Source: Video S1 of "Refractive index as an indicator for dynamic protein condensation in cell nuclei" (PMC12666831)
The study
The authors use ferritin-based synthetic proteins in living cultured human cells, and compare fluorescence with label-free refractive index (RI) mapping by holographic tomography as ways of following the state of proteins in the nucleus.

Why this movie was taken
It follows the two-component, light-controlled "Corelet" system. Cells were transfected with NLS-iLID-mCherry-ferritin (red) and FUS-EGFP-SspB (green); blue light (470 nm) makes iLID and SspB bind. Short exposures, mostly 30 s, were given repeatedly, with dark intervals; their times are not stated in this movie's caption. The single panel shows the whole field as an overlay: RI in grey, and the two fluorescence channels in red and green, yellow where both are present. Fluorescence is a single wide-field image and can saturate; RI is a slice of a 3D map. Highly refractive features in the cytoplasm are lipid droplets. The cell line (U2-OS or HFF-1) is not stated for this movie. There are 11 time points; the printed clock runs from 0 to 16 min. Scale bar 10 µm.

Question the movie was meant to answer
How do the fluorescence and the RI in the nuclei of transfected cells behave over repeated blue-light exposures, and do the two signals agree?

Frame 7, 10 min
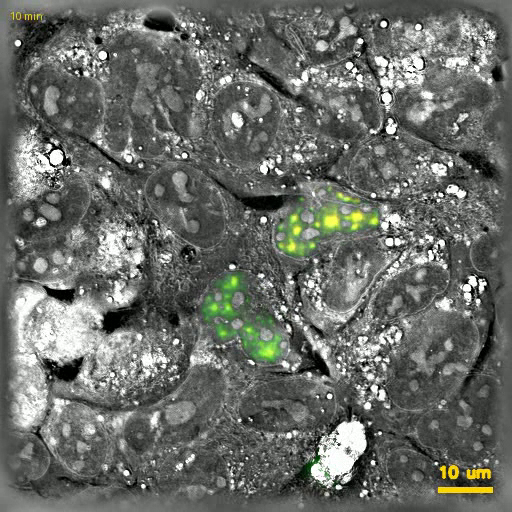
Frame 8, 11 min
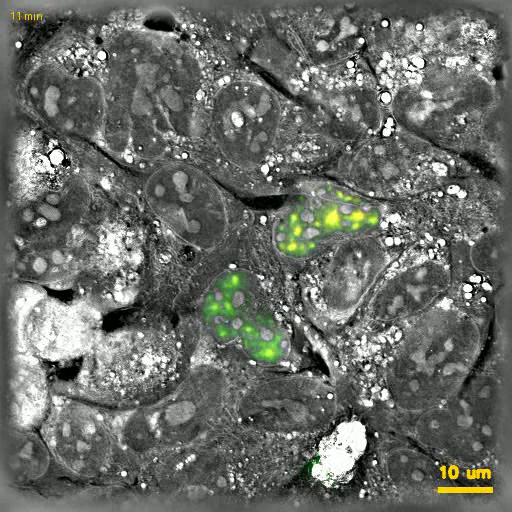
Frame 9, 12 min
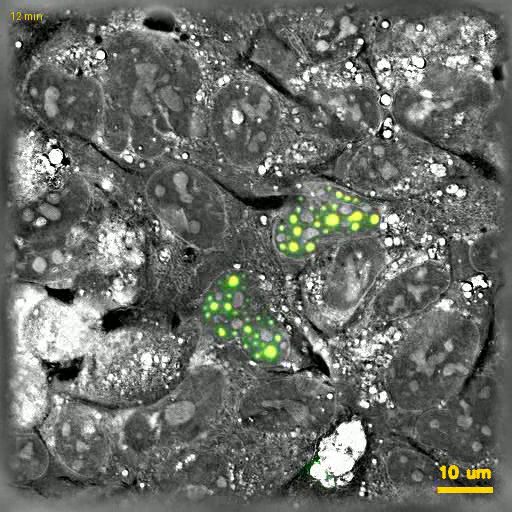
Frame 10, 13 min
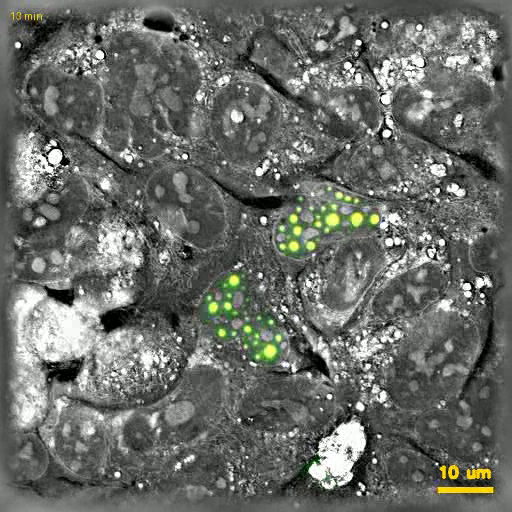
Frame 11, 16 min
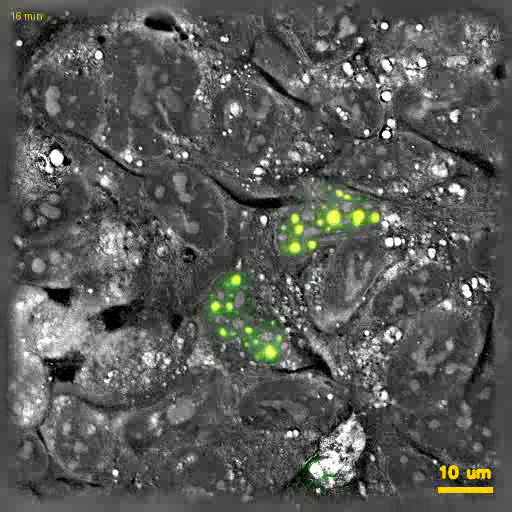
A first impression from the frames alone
Condensates hold out longer after the last pulse: more intact at 16 min than at 9 min despite a longer dark time. Seen: at 16 min, three minutes after the previous image, both nuclei still hold bright, compact cores at the large droplet sites. At 9 min, one minute after the previous condensed image, the droplets had already become soft patches, and at 4 min they were almost erased. According to the pulse marks in the companion recording used in the notes, the 16 min image follows more than three dark minutes. Simple iLID recaging predicts the opposite order. Inference: repeated cycling may age or mature the FUS-core phase, larger fused droplets may dissolve more slowly, or an unmarked light exposure fell between 13 and 16 min.

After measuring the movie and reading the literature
Leftover protein spots stronger after final light pulse
In two nuclei of one recording, light-driven protein droplets leave stronger fluorescent remnants after the last blue-light pulse than after earlier ones, although the refractive-index sign of true condensation has largely fallen; the paper already says these remnants sharpen with repeated cycles.

Do light-driven FUS-ferritin condensates persist better after the last pulse than after earlier ones? The deciding tests (a light log, equal pulses with equal dark times, FRAP, imaged chromatin) do not exist for this recording, so any cause is untested.

The image difference is real in both nuclei of the one recording. In the main overlay, compact cores remain at 16 min, while at 9 min the spots are soft and at 4 min almost gone. Because overlay scaling varies, I measured the separate channels in Video S2. Nuclear GFP unevenness was 0.28 and 0.22 at 4 min, 0.30 and 0.28 at 9 min, and 0.39 and 0.39 at 16 min. Of 42 matched droplets, 36 had higher GFP contrast at 16 than at 9 min and 30 higher mCherry contrast; the rest did not. Among 16 unsaturated droplets of similar size, retained GFP excess was 0.25 at 9 min and 0.40 at 16 min. The 11 min image, closer in dark time, gives the same order.

"Hold out longer" is less secure. Fluorescence sat on a plateau from 9 to 11 min. In Video S4, one other nucleus, spots lost most contrast within 30 s and then nearly levelled, higher after the second pulse (mCherry 1.36 against 1.18). That pulse was 210 s rather than 60 s, and the retained mCherry fraction did not rise (0.41 against 0.43). A larger residue fits better than slower dissolution.

Refractive index, the paper's marker of the condensed phase, falls by 16 min in Fig. 4B. Two results go against my reading. First, between 12 and 13 min, with no pulse marked, droplets stayed intact by both signals, whereas between 8 and 9 min they faded; this suggests either longer survival or an unmarked exposure. Second, nucleolar and untransfected contrast also drop at 16 min, so the RI loss may be overstated. My own RI extraction failed its positive control.

The paper already reports the core finding: after repeated cycles persistent fluorescence became more clearly defined, citing T10, the 16 min image, and it proposes spaces from which diffusion is slow. Ageing remains possible, since long activation gives persistent condensates there, but those kept high RI.

Verdict: observation confirmed in 2 of 2 nuclei, already in the source paper, ageing weakly supported. What remains new is size-matched numbers and two cautions about timing and RI. The useful test is equal pulses and dark intervals, mCherry-only imaging, and RI normalised to nucleoli.

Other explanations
1. Cycle-dependent ageing or gelation (first reader), about 0.15. For: retention rises at matched size and starting contrast; condensates stay intact from 12 to 13 min by fluorescence and RI, unlike 8 to 9 min; 20-min activation gives persistent condensates in the same paper, discussed as annealing. Against: those kept high RI for 30 min, while RI falls here by 16 min; S4 retained mCherry fraction unchanged. Cycle number, total light and time cannot be separated; no FRAP.
2. Unmarked light after 12 min, or re-activation by GFP imaging light, about 0.15. For: fluorescence contrast rises from 12 to 13 min without a marked pulse; no log; 1-s imaging exposures are described for Fig. 6. Against: none marked in mmc3, mmc4 or Fig. 4; imaging each minute at 9-11 min did not raise contrast; RI at 16 min is low, unlike just after a pulse.
3. Droplet size alone, about 0.08. For: retained GFP correlates with area (rho 0.82 at 16 min, 0.75 at 9 min). Against: retained mCherry at 16 min does not (rho 0.22, p 0.29), and the difference holds in droplets that did not grow (10/10 GFP, 8/10 mCherry). It contributes.
4. Focus, saturation or bleaching, about 0.07. For: apparent focus or RI calibration change at 16 min; large droplets are clipped. Against: holds in unsaturated droplets and both channels; total green only about 5% lower at 16 than 9 min, with saturation affecting totals.

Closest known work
Nearest: PMC12666831 (source, opened), same recording, same statement about persistent fluorescence after repeated cycles. What is left as new is only per-droplet, size-matched numbers and the 12-13 min and nucleolus cautions. PMC11465050 (opened by keyword): opto-poly-PR nuclear condensates, reversible within about 14 min of the last pulse, more persistent after RNA depletion; different protein, no cycle-number comparison in the passages read. PMC8613291 (abstract only): simulated chromatin network retards nucleolar coalescence; related mechanism, different body. Two ids tried from memory for the original Corelet and optoDroplet papers were not in the open collection; their content is known here only through the source paper, which cites irreversible aggregation of the same FUS domain in the predecessor system.

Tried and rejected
RI contrast at droplet sites from the false-colour panels of mmc3 and mmc4 failed its positive control: condensed frames could not be told from dispersed ones. That null is ignored; I rely on Fig. 4B and the S3 line plot, read by eye. Summed intensity from the main overlay was rejected because of display scaling and grey background. Two S4 scripts crashed; a check worked. Size alone was rejected as the whole answer. Dark times from bar positions in Fig. 4B were rejected because the axis is categorical. Eight literature searches showed no test of Corelet cycle number against residual fluorescence.

